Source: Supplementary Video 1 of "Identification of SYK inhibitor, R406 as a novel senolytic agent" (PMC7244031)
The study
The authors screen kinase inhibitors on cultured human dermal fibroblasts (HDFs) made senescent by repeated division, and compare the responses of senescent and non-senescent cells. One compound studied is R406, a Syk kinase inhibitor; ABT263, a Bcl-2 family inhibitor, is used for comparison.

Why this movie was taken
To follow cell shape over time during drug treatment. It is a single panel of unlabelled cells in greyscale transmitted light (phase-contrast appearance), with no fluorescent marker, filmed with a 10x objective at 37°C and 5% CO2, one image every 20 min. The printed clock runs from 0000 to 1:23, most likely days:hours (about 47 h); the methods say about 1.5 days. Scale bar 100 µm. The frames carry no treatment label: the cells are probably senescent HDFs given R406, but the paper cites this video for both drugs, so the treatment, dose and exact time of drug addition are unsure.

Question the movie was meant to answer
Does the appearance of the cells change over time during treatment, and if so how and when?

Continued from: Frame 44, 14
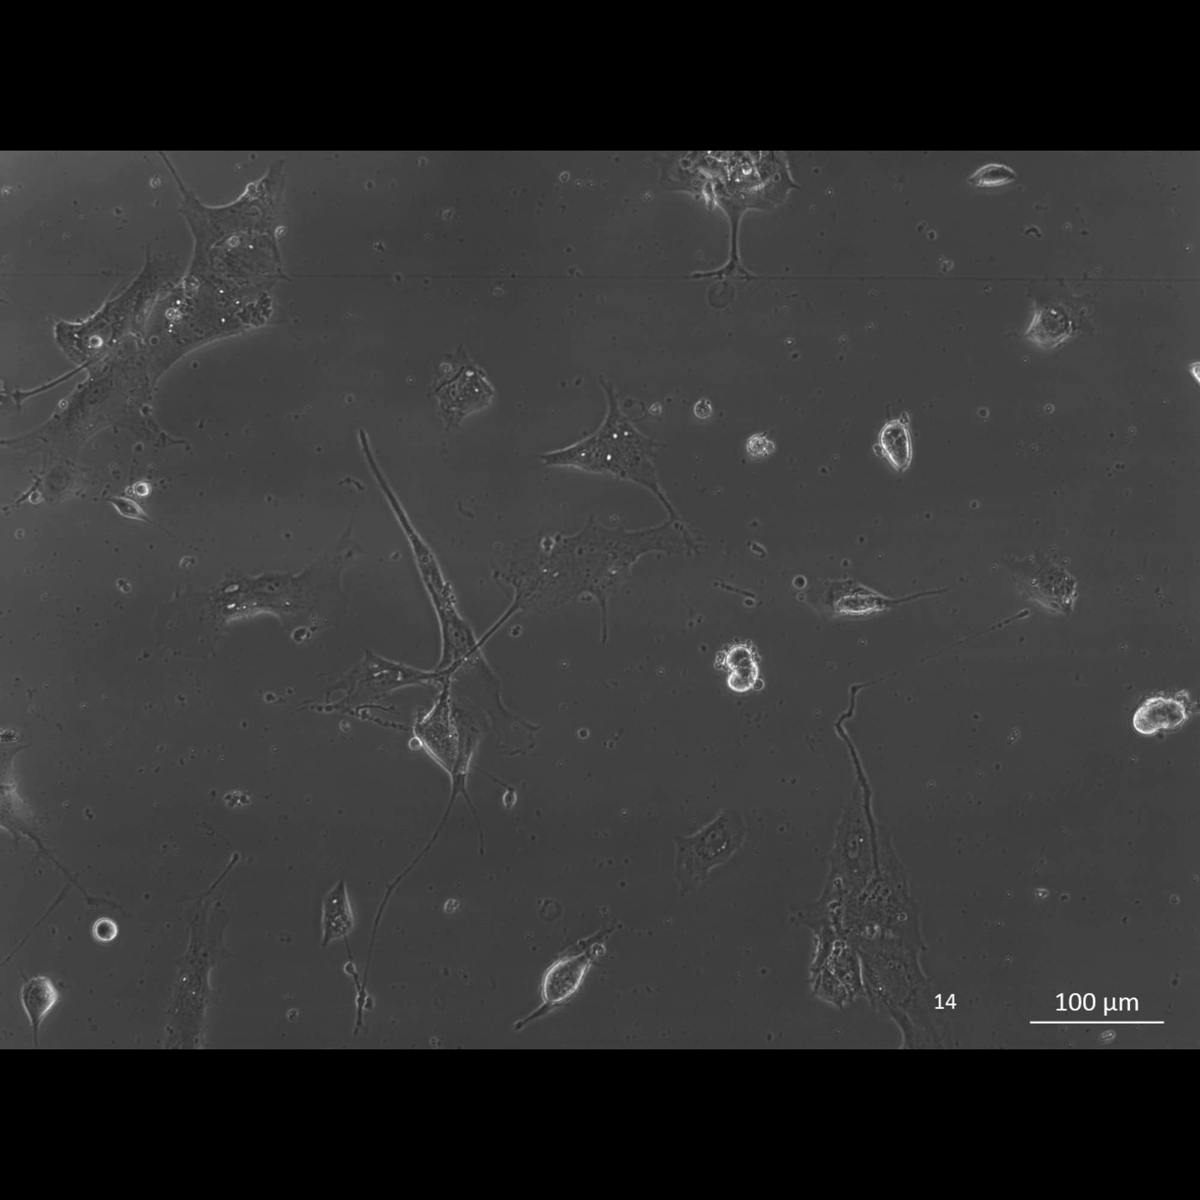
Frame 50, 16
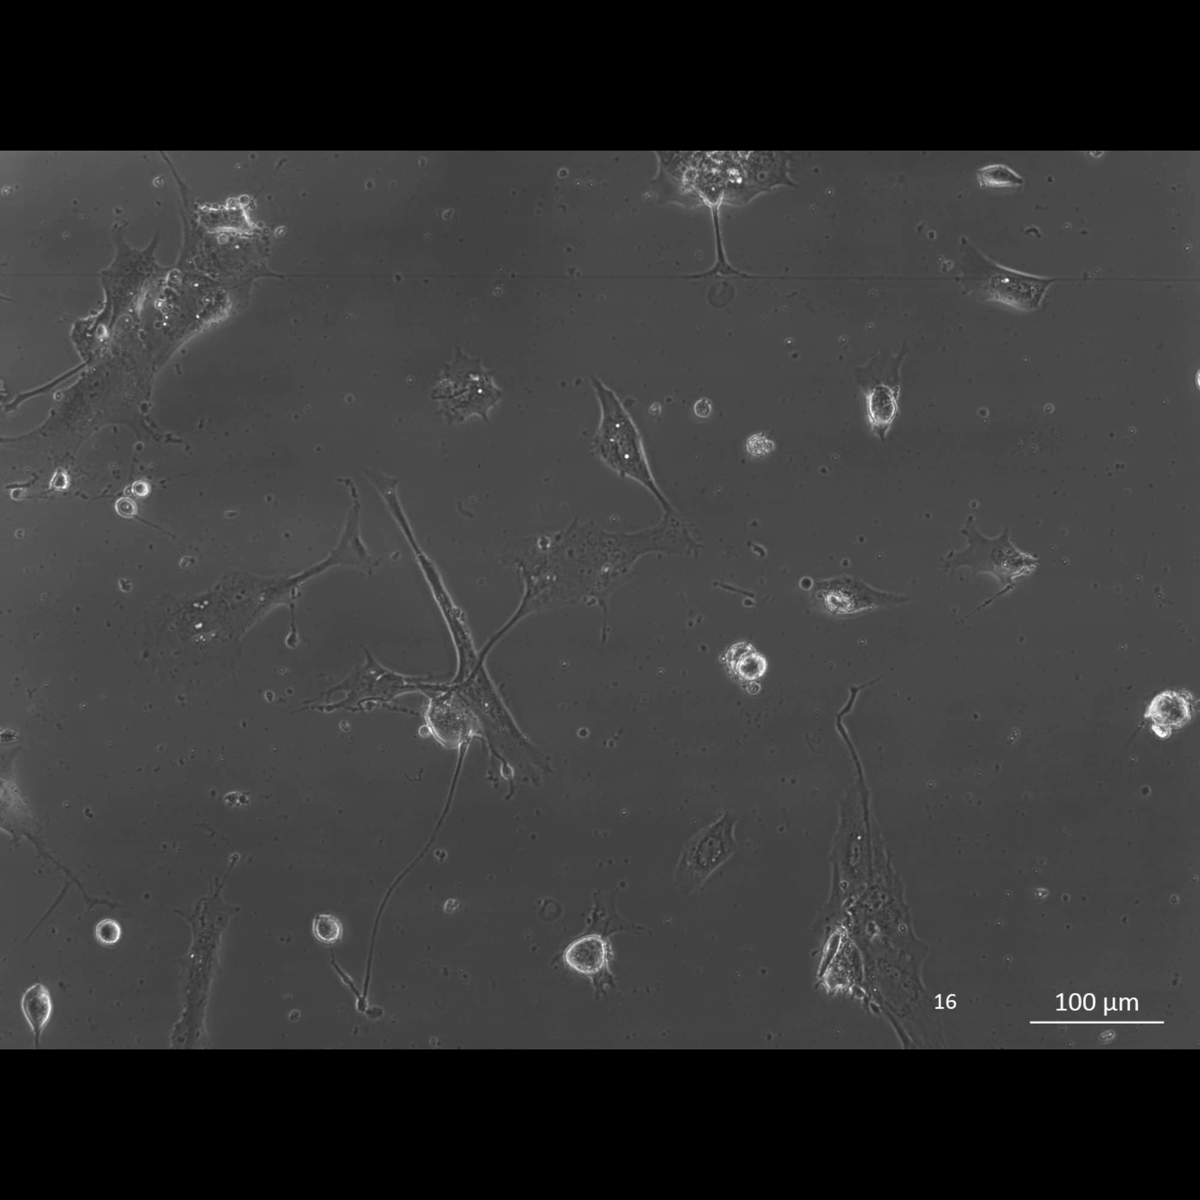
The fibroblasts are still splitting into repair and collapse, but the recovering cells now polarise. The upper-right oval cell pushes out a thin sheet within about 20 minutes and fans it wider while its body stays rounded, so actin-driven protrusion and new adhesion precede flattening. The ragged cell above it becomes polygonal and shifts upward, and the cell at the right grows a lobed front as its rear narrows, resembling ordinary crawling.

A fresh wave of rounding hits other cells. The spindle at bottom centre shortens over roughly an hour into a ball ringed by retraction spikes, a small cell at lower left rounds, and one in the upper-left group bunches up within the last 20 minutes. Such staggered timing suggests each cell has its own contraction threshold.

The central ball's two lobes draw closer but stay distinct: a bright, smooth sphere now overlaps a dimmer, blebbed partner. That fits two joined cells in different states better than a dividing one. The knobbly cell also rearranges its blebs without spreading, possibly dying, though ongoing shape change shows its cortex may still be active.

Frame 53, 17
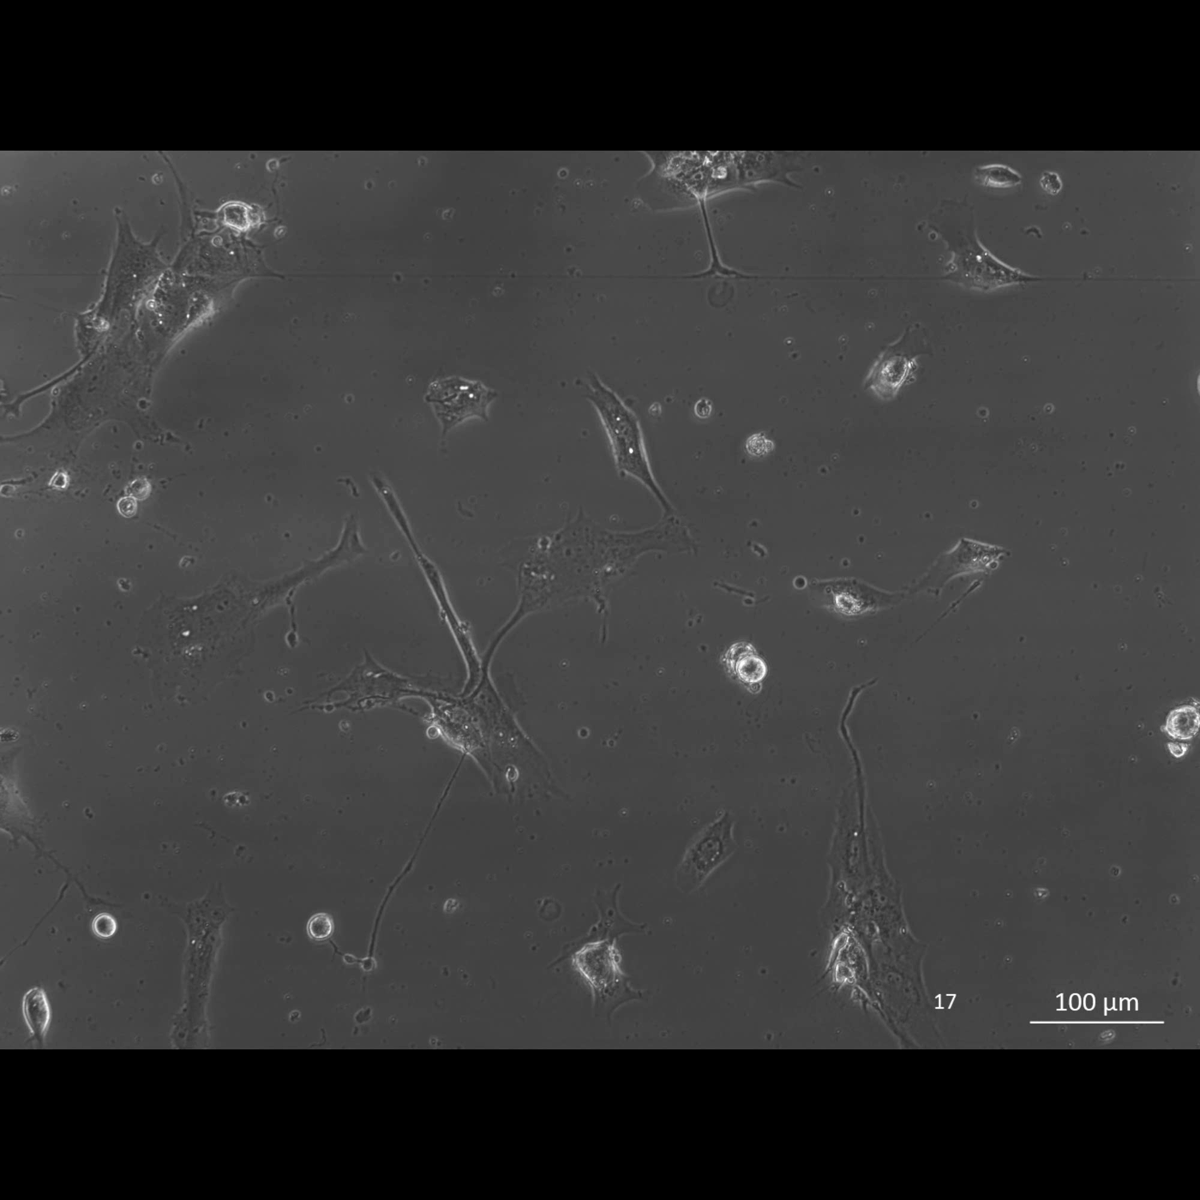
Recovery dominates this hour: several fibroblasts re-engage the dish, and the newest rounding already proves reversible. The bottom-centre ball loses its smooth outline and turns angular, pushing thin skirts out among its retraction spikes, so it stayed fully round only briefly. In the central chain, the domed body flattens within about 40 minutes as its long thread thins, probably because cytoplasm is being redistributed into a spreading sheet.

The cell at the right redirects protrusion, drawing in its upper lobe and extending a tapering arm until it reaches its compact left-hand neighbour, the cell that began as the tethered, lobed body; whether a junction forms cannot be seen. The oval cell above rounds further as its sheet shrinks, then spreads a new one in the last 20 minutes, a swing between contraction and protrusion.

Against this trend, the bunched upper-left cell becomes a refractile ball. The knobbly cell shifts outward and its thread disappears, suggesting weaker anchorage, while the central ball stays blebbed; neither recovers.

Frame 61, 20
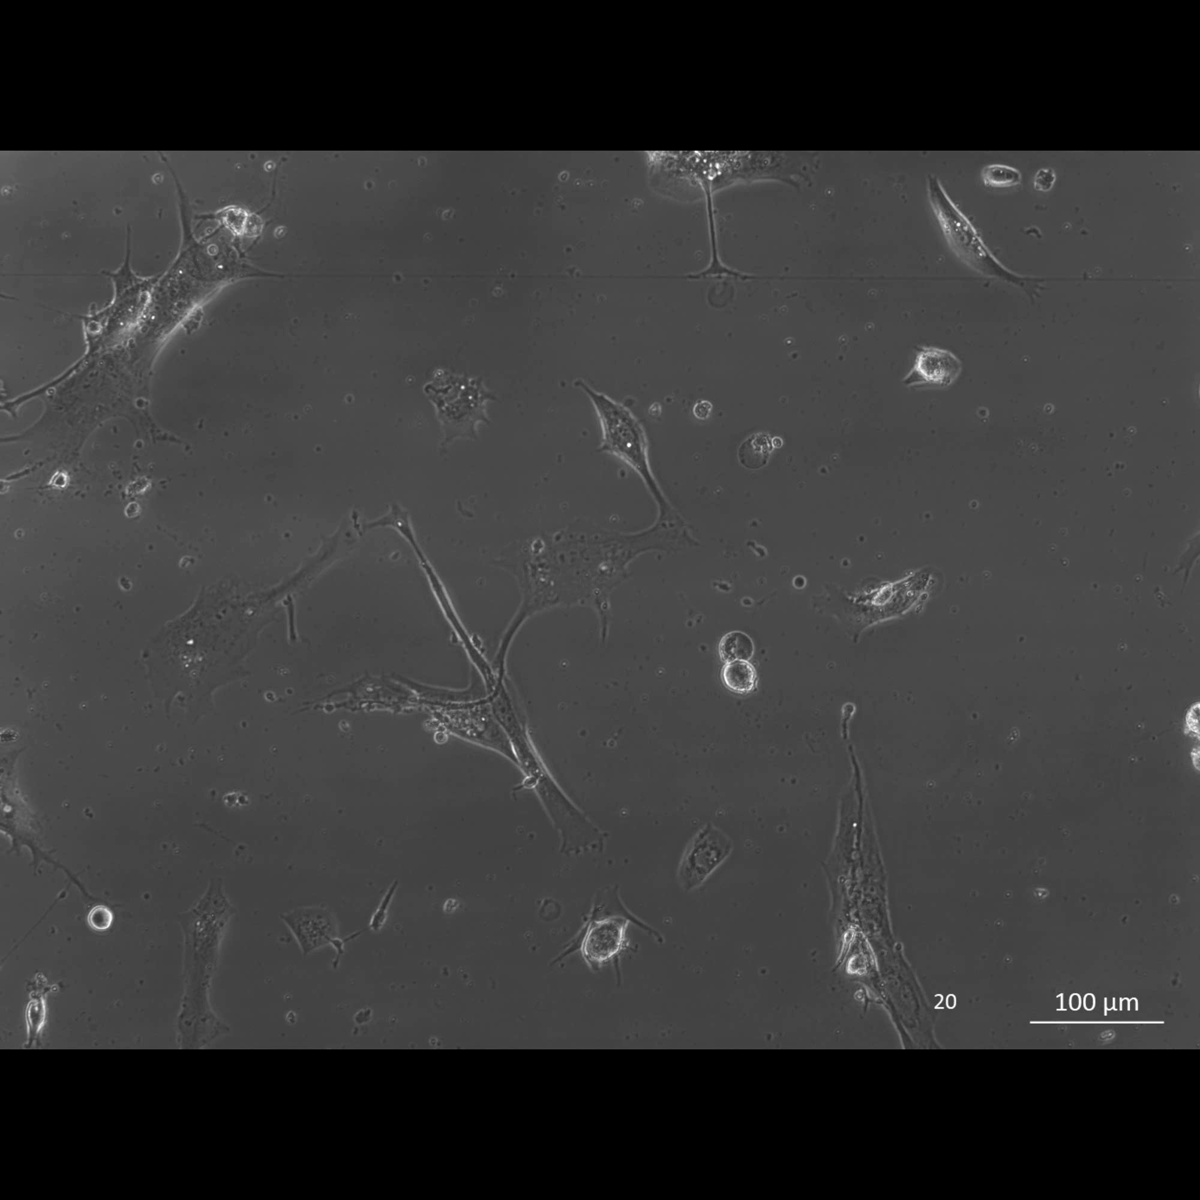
Living fibroblasts keep cycling between grip and contraction, while one small body fails outright. The bubbly body briefly brightens at clock 19, then within 20 minutes inflates a large, clear balloon. This fits plasma-membrane failure, perhaps secondary necrosis after apoptosis, though no permeability marker confirms it. Soon afterwards the blebbed half of the central ball swells into a dim, round lobe beside its bright, smooth partner. One of its two joined cells may be failing the same way, or this is one very large bleb.

Elsewhere, the round lower-left cell flattens at about clock 18 as the long thread nearby breaks and its remnant recoils to a sliver. The oval cell rounds, spreads a skirt, then pulls back onto one short foot, while its upper-right neighbour stretches into a spindle. The bottom-centre cell rounds up again among its spikes, so last hour's recovery did not hold.

At the right, the cell that extended an arm broadens it against its compact neighbour by 18, and the two shorten together into one body by 20. A curved boundary shows between them at 19, and both have been separate since the start, so these are two cells; whether they then overlap or fuse cannot be seen.

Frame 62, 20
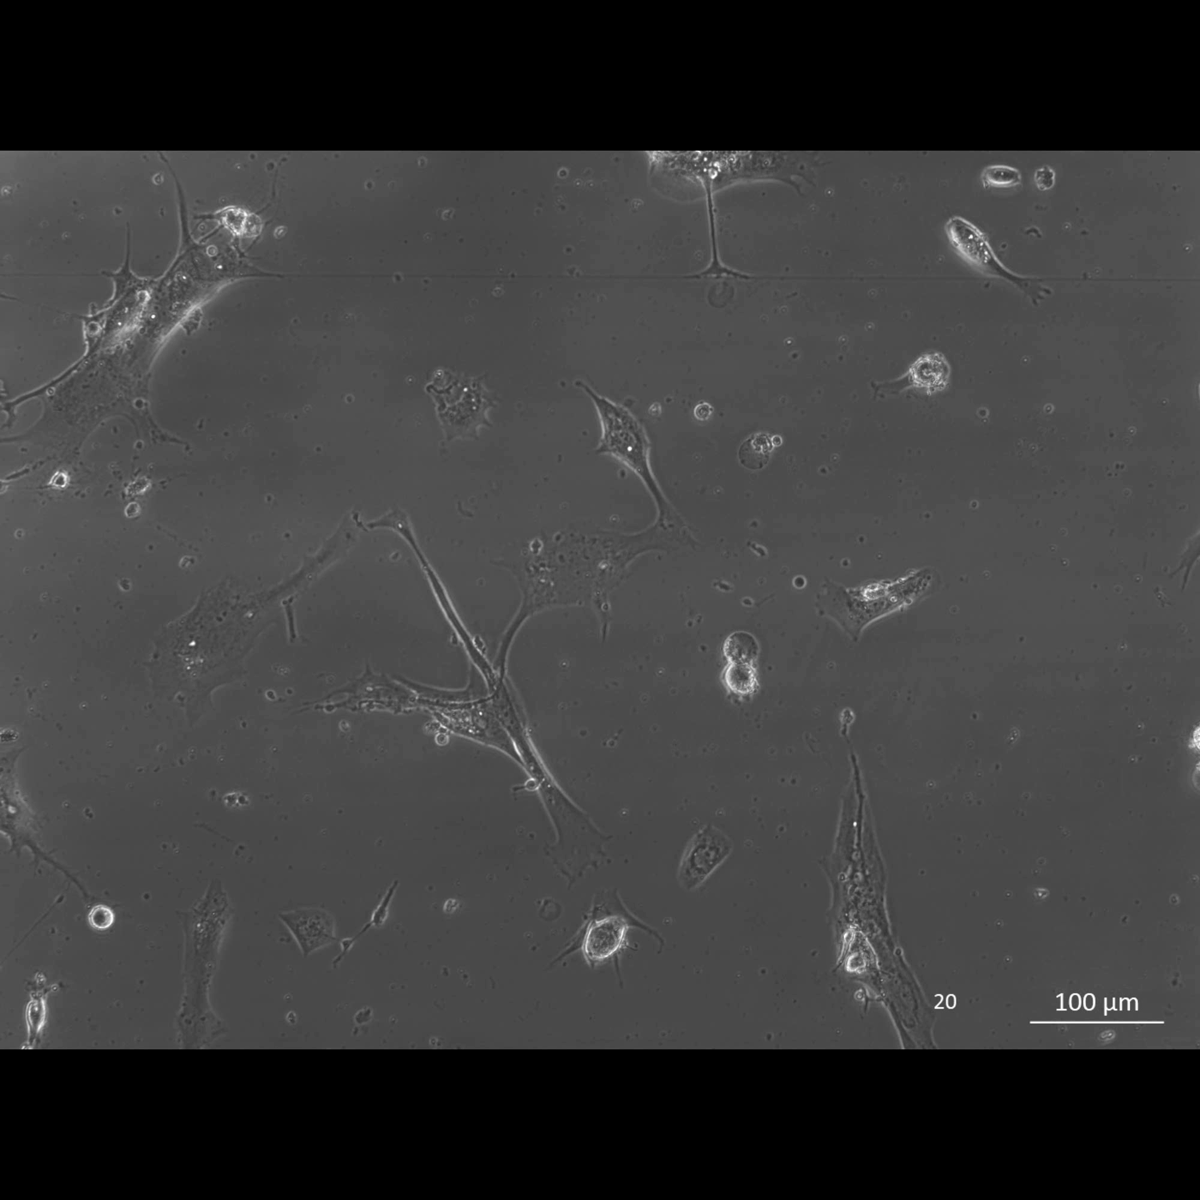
The fibroblasts keep switching individually between contraction and spreading, and contraction is often one-sided. The upper-right spindle draws its upper end into a thick, refractile body while its forked lower foot holds, as expected if adhesions fail at one end before the other. The oval cell below it rounds into a heavily blebbed ball, its short foot stretching into a longer tether. Blebs form when actomyosin pressure pushes membrane away from the cortex, so they can reflect strong contractility and need not mean death.

The joined pair at the right does the reverse, fanning a thin sheet from its lower-left side while the bright, compact core of one partner is pushed toward the upper edge. One partner is probably spreading beneath or past the other. The bottom-centre cell stays round among its spikes.

In the central ball, the bright half puts out its first small feet at its lower edge, so at least this partner can still protrude and may be starting to regain its grip. The dim lobe changes little in size and becomes more evenly granular. The ballooned small body barely changes.

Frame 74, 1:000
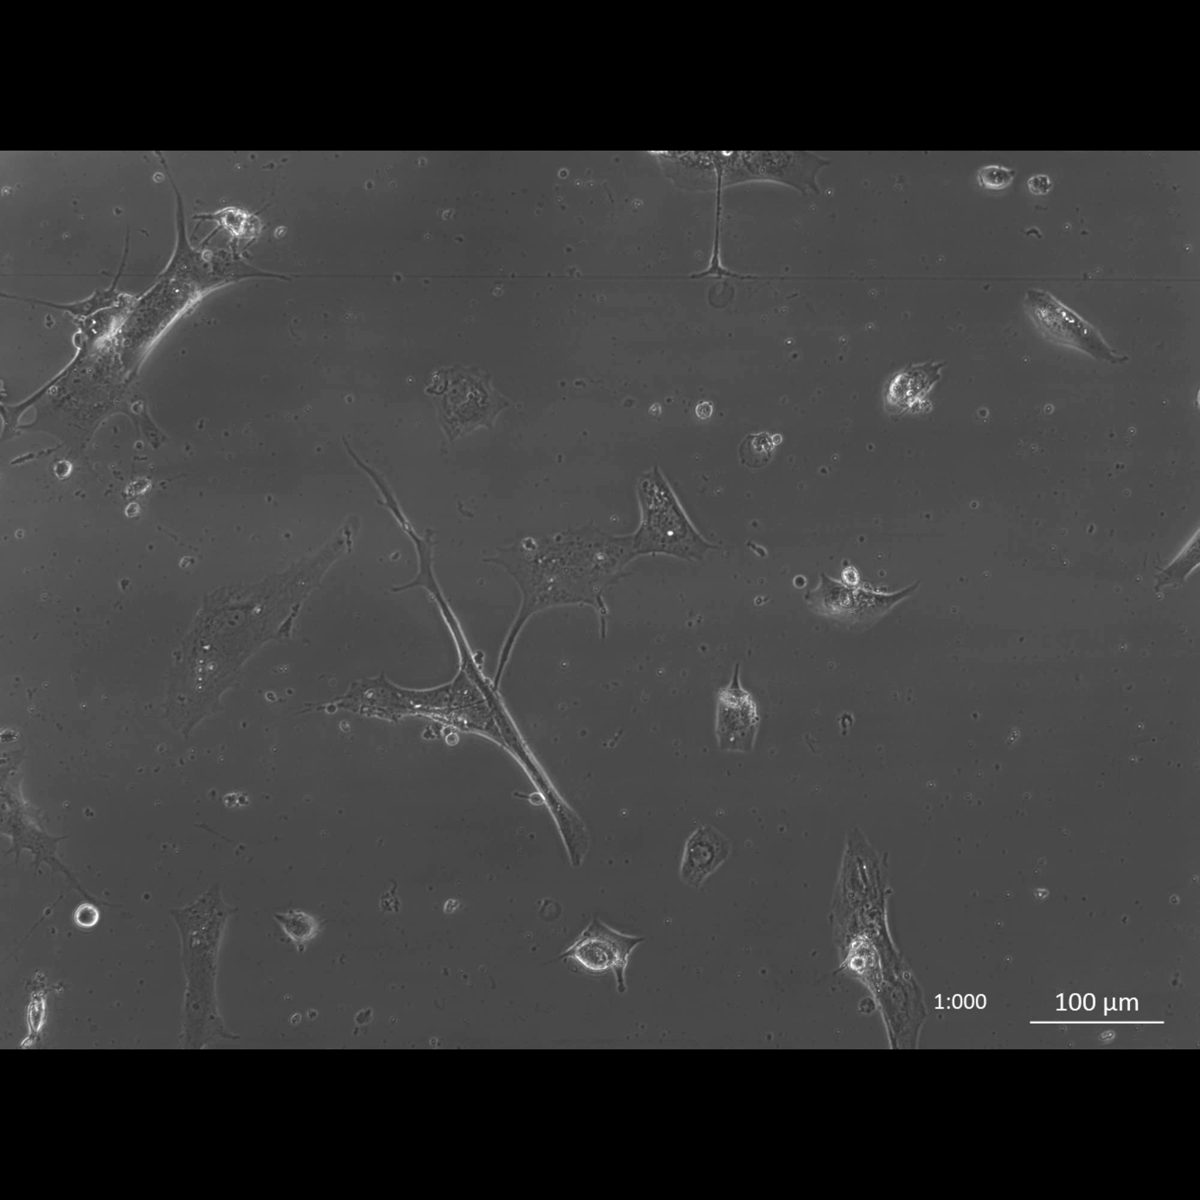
One partner of the central ball re-spreads, so that body was not simply dying. About twelve hours after the pair rounded up, its bright half turns angular near clock 21, plants processes and flattens over roughly two hours into a four-sided cell with a short upper spike. Prolonged rounding is therefore survivable here. The dim lobe rides on top, then shrinks into a small refractile cap: either the remains of the second cell or a large bleb being drawn in.

The upper-right cell draws its body toward the foot that held, then flattens and moves on, so its one-sided contraction now looks like rear retraction during crawling. The bottom-centre cell also spreads sheets again, while the oval cell extends sheets without flattening. In the chain, the upper spindle pulls in its top and becomes triangular.

Contraction continues elsewhere: a small lower-left cell shrinks late, and the tall lower-right cell abruptly withdraws its tip near 20, leaving a fragment. In the joined pair, one cell fans out while the other's refractile core, followed since before they met, is left as a round body at the margin, so it is probably a cell remnant rather than a new bleb. The small ballooned body stays inert, probably dead; the knobbly cell leaves view, fate unknown.

